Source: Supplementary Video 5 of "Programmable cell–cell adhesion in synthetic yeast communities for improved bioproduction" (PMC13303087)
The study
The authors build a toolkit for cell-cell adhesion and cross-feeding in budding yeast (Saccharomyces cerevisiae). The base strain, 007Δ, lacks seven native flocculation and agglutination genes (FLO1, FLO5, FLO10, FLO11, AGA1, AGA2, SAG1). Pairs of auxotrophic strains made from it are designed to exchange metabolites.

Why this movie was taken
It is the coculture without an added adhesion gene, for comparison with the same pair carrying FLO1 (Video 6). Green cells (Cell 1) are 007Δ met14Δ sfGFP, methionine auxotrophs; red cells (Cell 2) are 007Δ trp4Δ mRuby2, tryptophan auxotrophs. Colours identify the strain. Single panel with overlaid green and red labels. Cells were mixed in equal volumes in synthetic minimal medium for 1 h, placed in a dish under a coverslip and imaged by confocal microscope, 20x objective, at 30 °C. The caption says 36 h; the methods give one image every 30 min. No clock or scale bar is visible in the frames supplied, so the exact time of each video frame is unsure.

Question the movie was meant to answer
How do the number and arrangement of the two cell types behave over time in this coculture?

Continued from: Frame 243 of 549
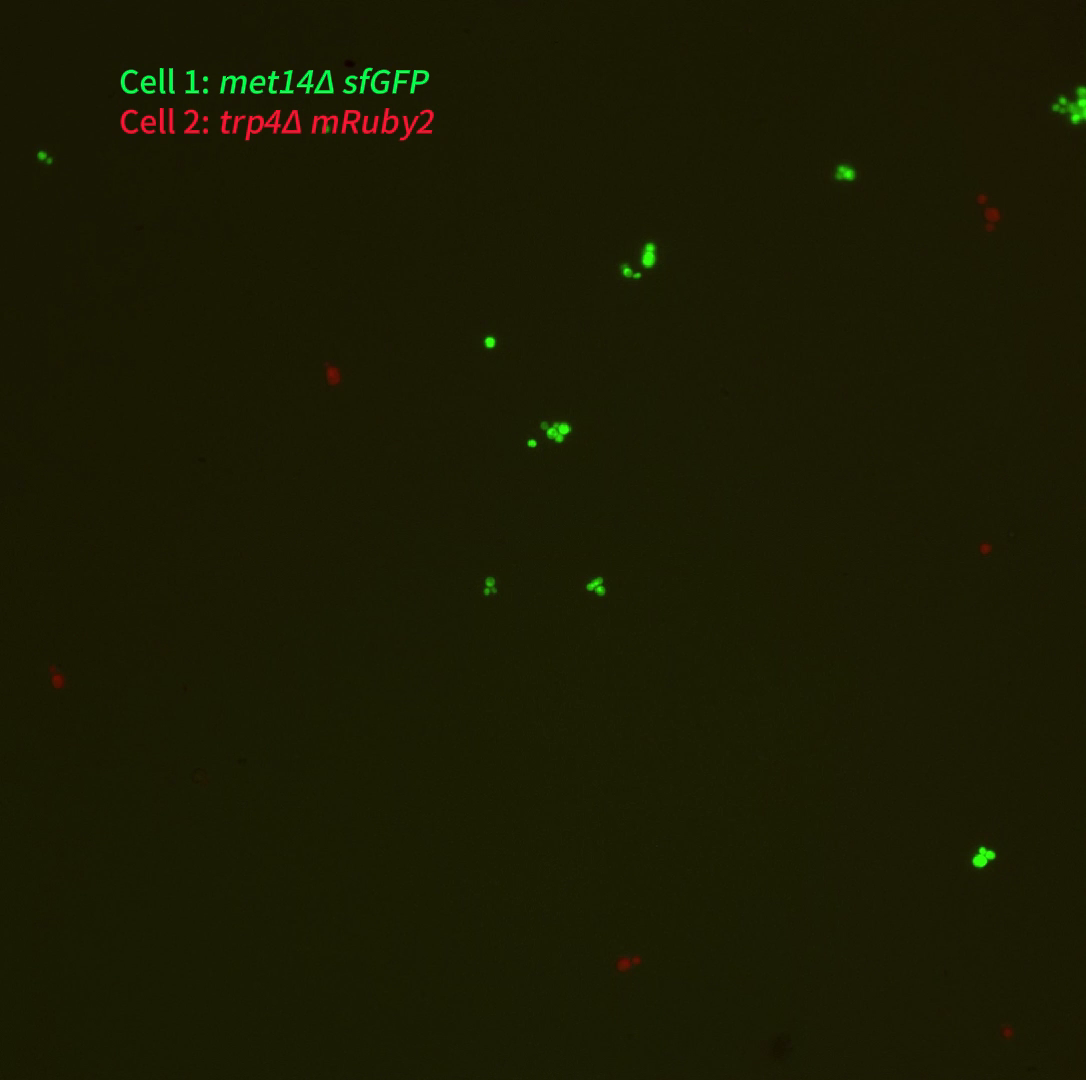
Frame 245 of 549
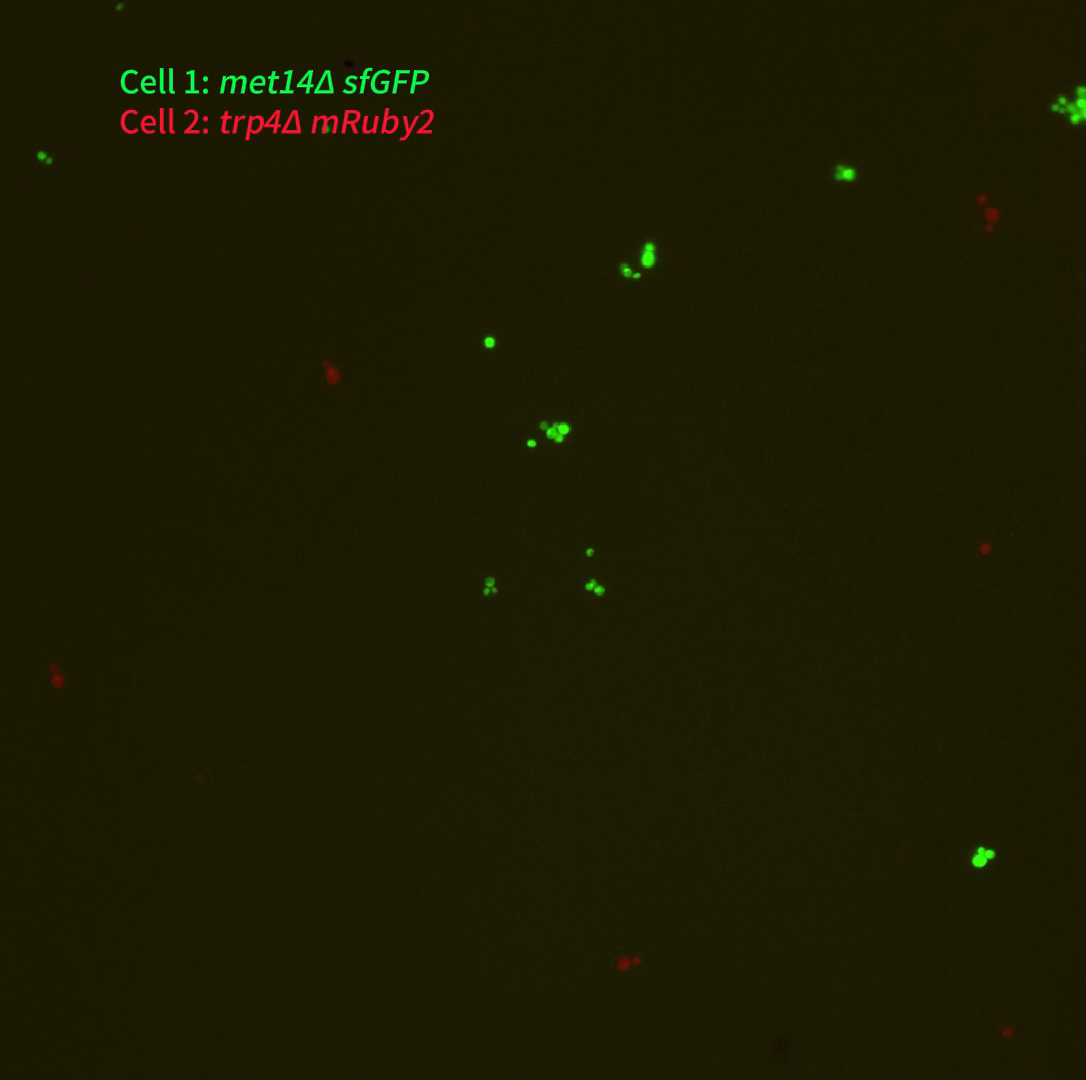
A met14Δ daughter has probably come away from its family, showing how weakly this strain holds together without flocculins. One cell disappears from the small group that had recently reached three and, in the same step, a similar cell appears about three cell diameters away, then stays there. Growth cannot jump that far. Once the septum between mother and daughter has been digested, little should hold the two together, so a slight flow or a neighbour's push could free the daughter. What remains still looks like two cells plus a small one, perhaps a bud that had been hidden. A stray cell settling nearby is less likely. Another dim met14Δ cell appears at the field's margin, which suggests that loose cells are being carried about. So my earlier remark that new cells stay beside their mothers was too broad.

The trp4Δ strain may be gaining a fourth budding cell: one single now shows a clearer small lobe, though rolling is possible. The loosened met14Δ cell lands alone, so the strains remain unmixed.

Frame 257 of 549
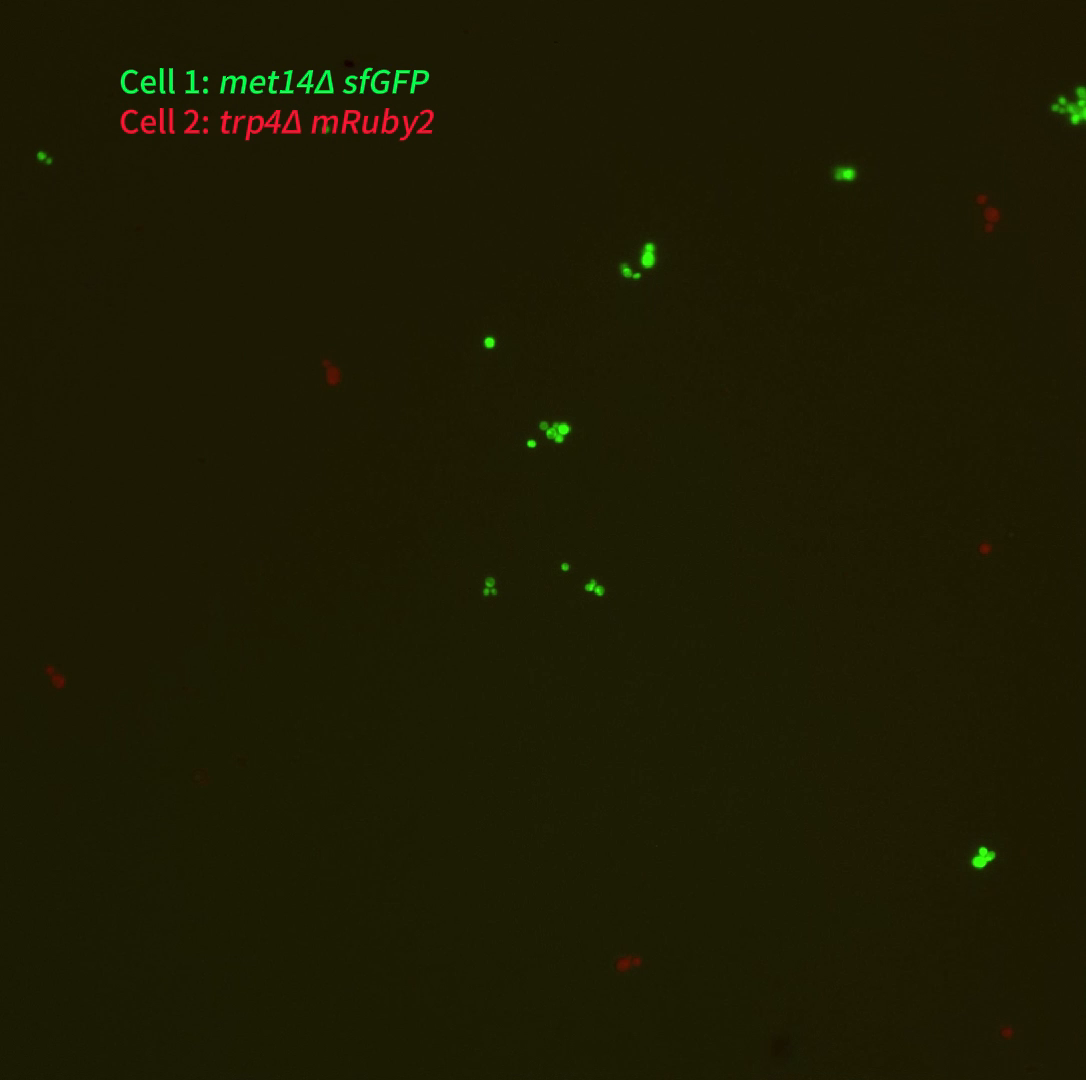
The freed met14Δ daughter is still loose. It shifts again, by about three cell diameters, while its family and the other settled groups stay put, so this is real movement rather than stage drift. The dim met14Δ cell at the margin disappears in the same step, probably carried out of view or focus. A slight flow could explain both, but an unattached yeast cell can also wander several cell widths in half an hour by thermal motion alone. Neighbours could therefore meet by passive wandering of unattached cells, as well as by growth or disturbed liquid. The daughter moves beside its own family, not toward a trp4Δ partner, and no mixed contact forms.

Growth adds little, as expected over what is probably a single imaging step of about half an hour. A small cell in one met14Δ cluster looks brighter, and the bud on one distant trp4Δ cell stands out more clearly. Both suggest slow enlargement, though the cells may simply have rolled. The unbudded met14Δ single remains unchanged.

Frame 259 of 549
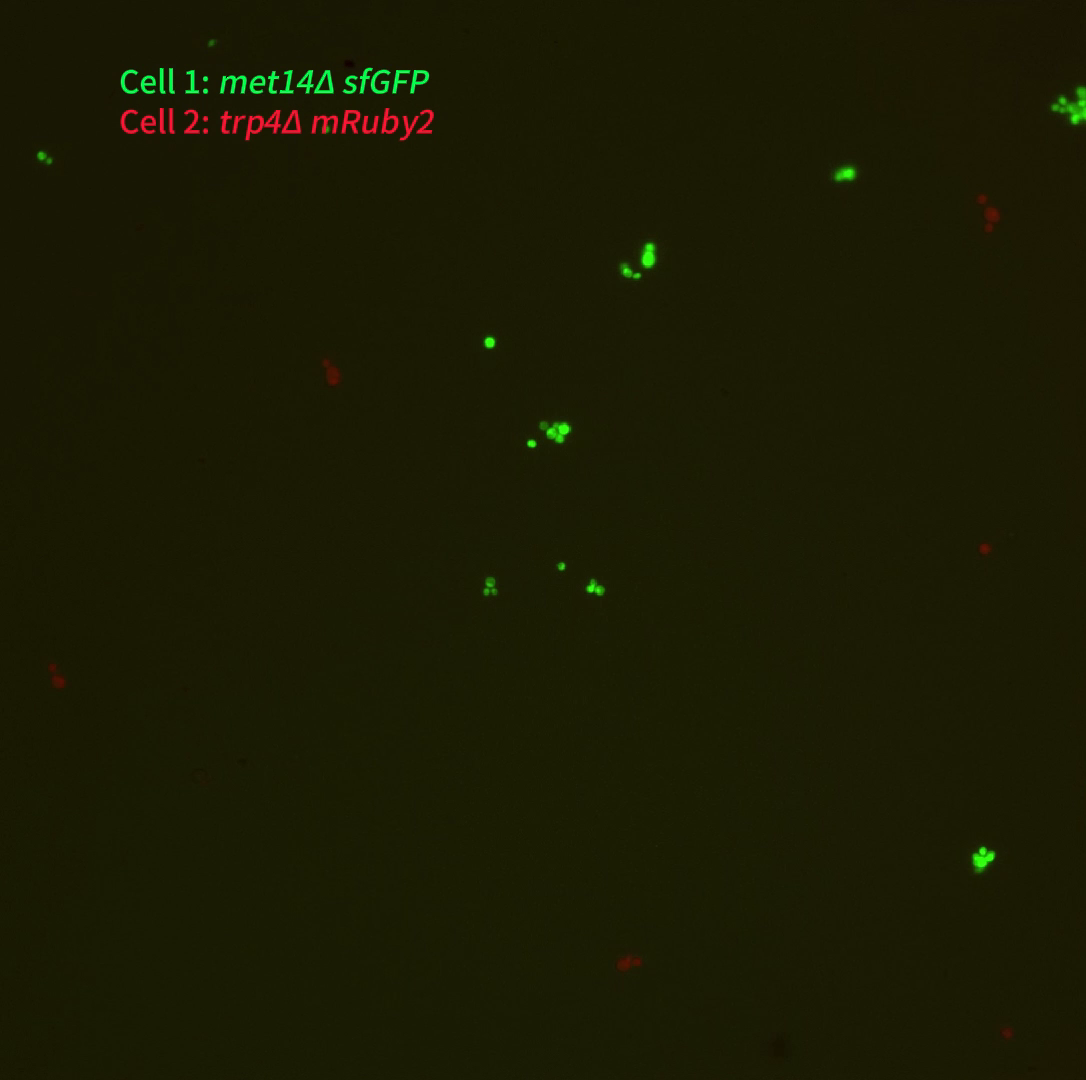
The community rearranges slightly more than it grows, as expected over what is probably a single imaging step. The freed met14Δ daughter moves less than half a cell width, after hops of about three cell diameters, while its family stays put. Such uneven steps argue against a steady flow; thermal wandering with brief sticking to the glass, or intermittent flow, fits better. A dim met14Δ cell comes into view far from any group, probably carried or settling in from outside the field or focal plane, so loose cells continue to circulate.

The met14Δ cluster on the far side of the field now shows four or five cells instead of about three. So many births in one step are unlikely, so stacked cells have probably rolled apart and exposed hidden ones. One distant trp4Δ cell and its bud tilt and look more distinct, perhaps as they separate. No mixed contact forms.

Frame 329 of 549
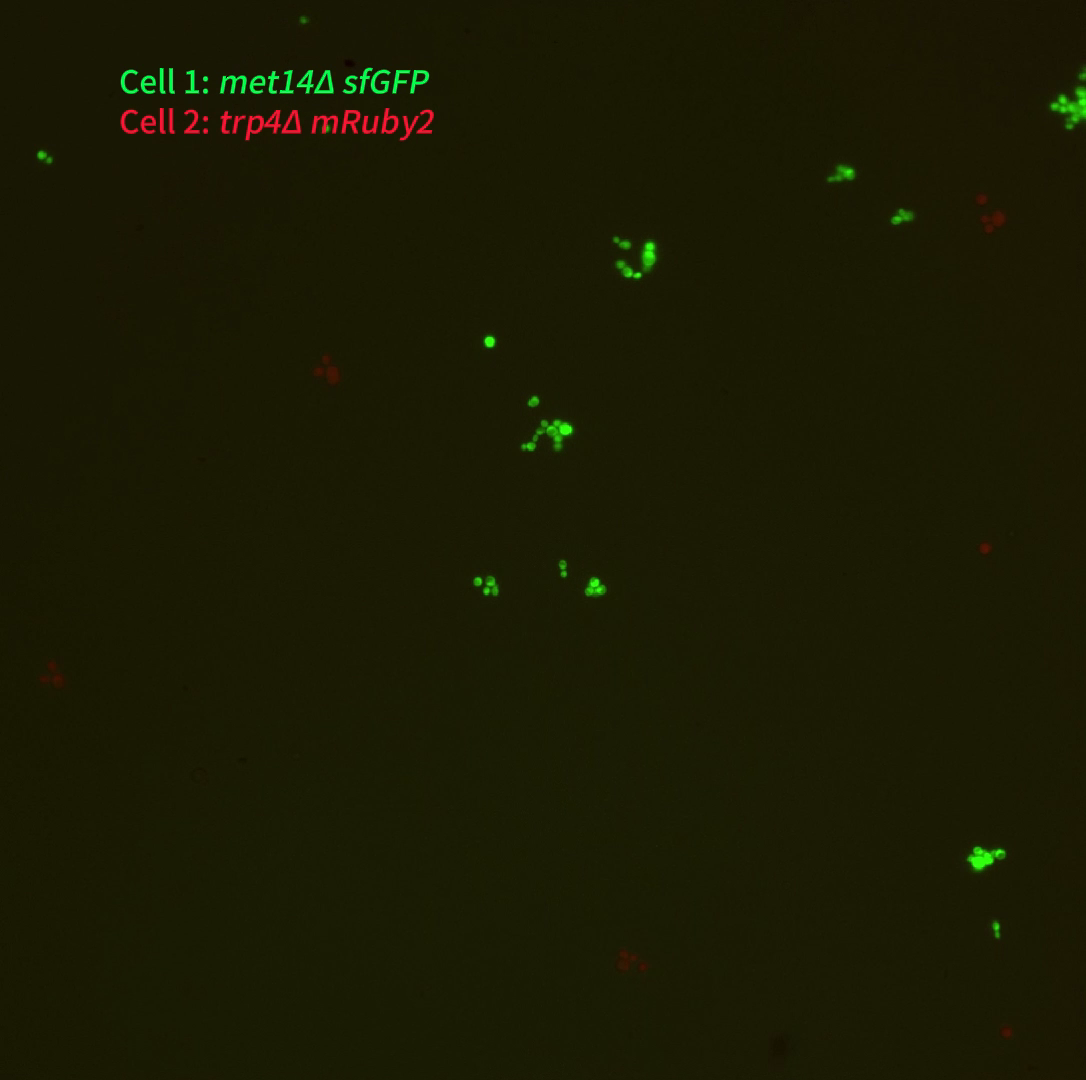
Both strains are now growing in many places, which makes exchange through the liquid more likely. Four trp4Δ families reach about three to five cells each, more than one or two daughters paid for by recycled protein. The original met14Δ doublet's cluster, stalled earlier at about five, grows to roughly ten, so stored sulfur alone no longer explains met14Δ growth. In other work met14Δ cells without a sulfur supply stop after residual growth, but resume when another strain supplies hydrogen sulfide gas (PMC10729969); here the supplied molecule could be sulfide or methionine, and nutrients from dead cells could still contribute. Growth stays uneven: one bright met14Δ single and two trp4Δ singles do not bud. In the dividing trp4Δ families mRuby2 falls by about a quarter to a half, against about 10–20% in the undivided singles, probably because growth dilutes mRuby2 faster than the cells make it.

Met14Δ daughters keep coming loose and founding new families. The earlier freed daughter buds where it rests, and a cell shed by the far cluster moves off and buds. A pair slips from another group toward the trp4Δ family near the edge and gains a cell, but stops several cell diameters short. No mixed contact forms.

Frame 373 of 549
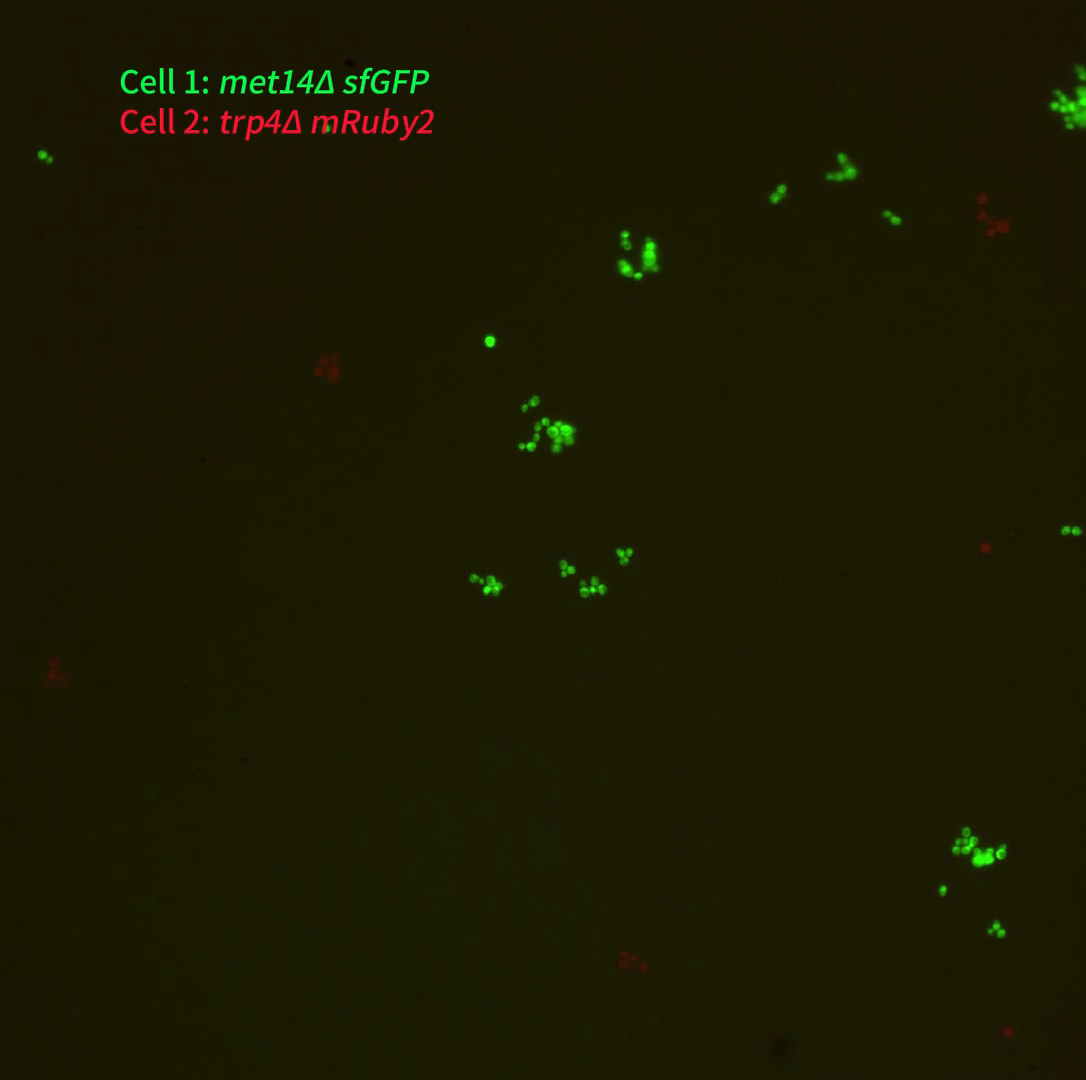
Growth and shedding of loose cells continue together, so the met14Δ strain spreads as more, smaller families. The small family that had slipped toward the trp4Δ family splits into two pairs midway through the interval. The pair already farther from the trp4Δ cells then moves farther away, while its sibling pair stays about where it was, so nothing suggests attraction to a partner. A far met14Δ cluster roughly doubles in visible cells, though unstacking may inflate this, and a single cell appears beside it, hops about three cell diameters and stays. A met14Δ trio appears abruptly beside another cluster, either detached from a stack there or carried in intact. A met14Δ pair also appears at the field's margin and settles some seven cell diameters from an undivided trp4Δ single.

Over about 2.9 h, the trp4Δ strain adds less: two families gain perhaps a cell each, while two singles remain undivided, as does the bright met14Δ single. Continued growth in both strains without contact fits a dilute, shared pool of leaked metabolites. Trp4Δ growth may lag because there are still few cells to supply it. The strains remain unmixed.

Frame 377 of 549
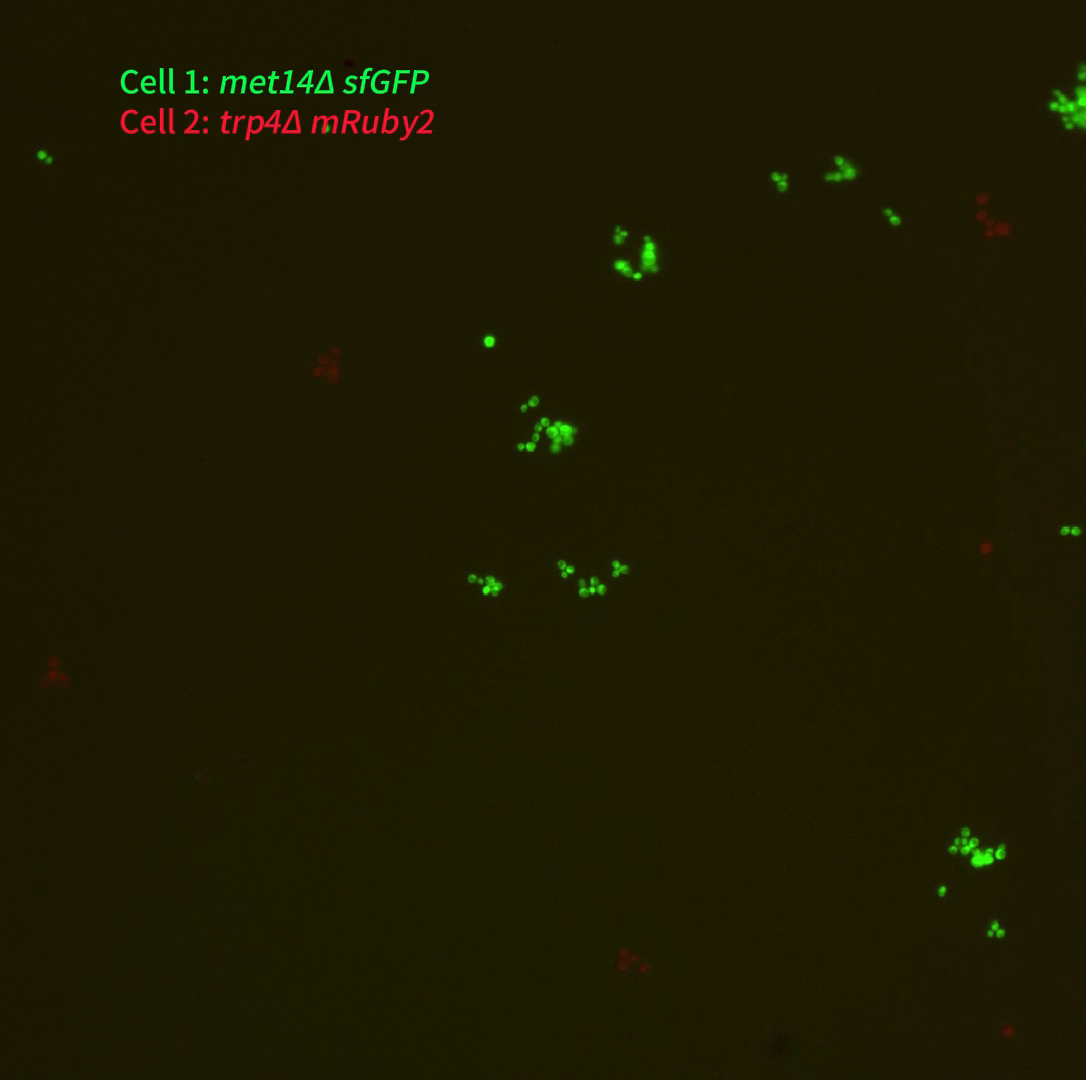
Over what is probably one imaging step, met14Δ families shift and roll, but neither strain clearly adds cells. One trio moves about one cell diameter toward its met14Δ neighbours and turns while staying together, so its members are still joined to each other, perhaps by incompletely separated septa or buds, but only loosely held to the glass. A small family elsewhere moves a similar distance in a different direction, while most groups stay put. Such mismatched moves argue against a shared flow and favour thermal wandering, probably slowed by partial sticking.

Two apparent met14Δ pairs now show three cells, one in the family that moved and one beside a large cluster. Both also turned, so the extra cell may have been a hidden bud brought into view; growth during the step could have helped enlarge it. The trp4Δ families keep their places and similar visible sizes, and no mixed contact forms.

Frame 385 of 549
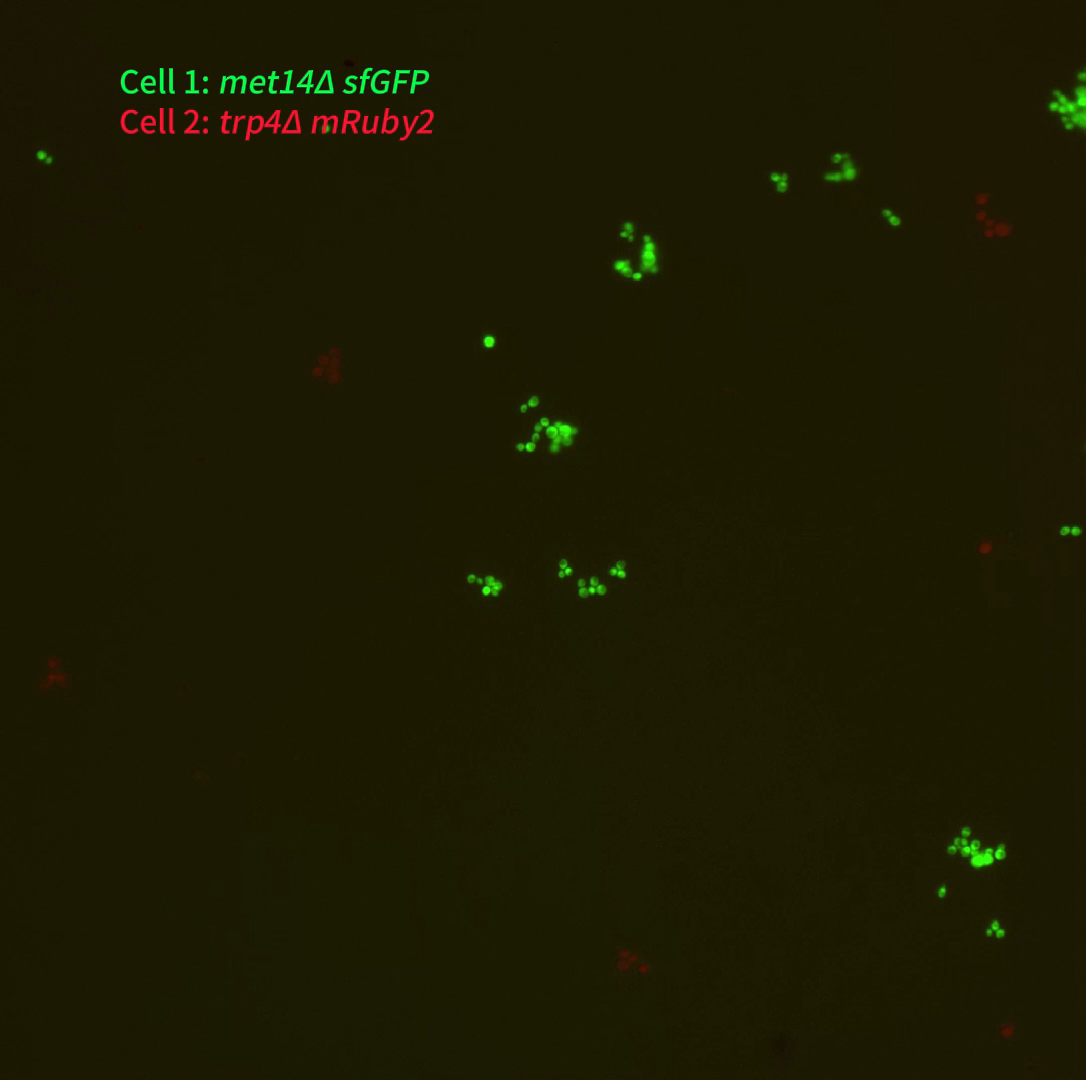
The community spends this single imaging step, about half an hour, mostly rearranging within its families, but one long-undivided trp4Δ single may be starting to bud. This cell, below the far met14Δ cluster, now carries a small dim lobe on one side; a bud that keeps enlarging would confirm it. The other undivided trp4Δ single and the bright met14Δ single remain unchanged. A small met14Δ cell beside the far cluster also shows a faint lobe.

Elsewhere a met14Δ trio moves about one cell diameter closer to its large met14Δ neighbour and turns as a unit, while that neighbour barely changes. Two other trios turn almost in place. Joined cells that pivot without travelling are probably held to the glass at one or two points while thermal motion swings the rest. One met14Δ group near the edge trp4Δ family now shows two cells side by side at its outer end, where one was clear before. A bud may have enlarged there, but a hidden cell rolling into view is just as likely. Cells in the far met14Δ cluster also shift slightly. One distant trp4Δ family changes its outline too, so small rearrangements are not confined to met14Δ cells. No mixed contact forms.

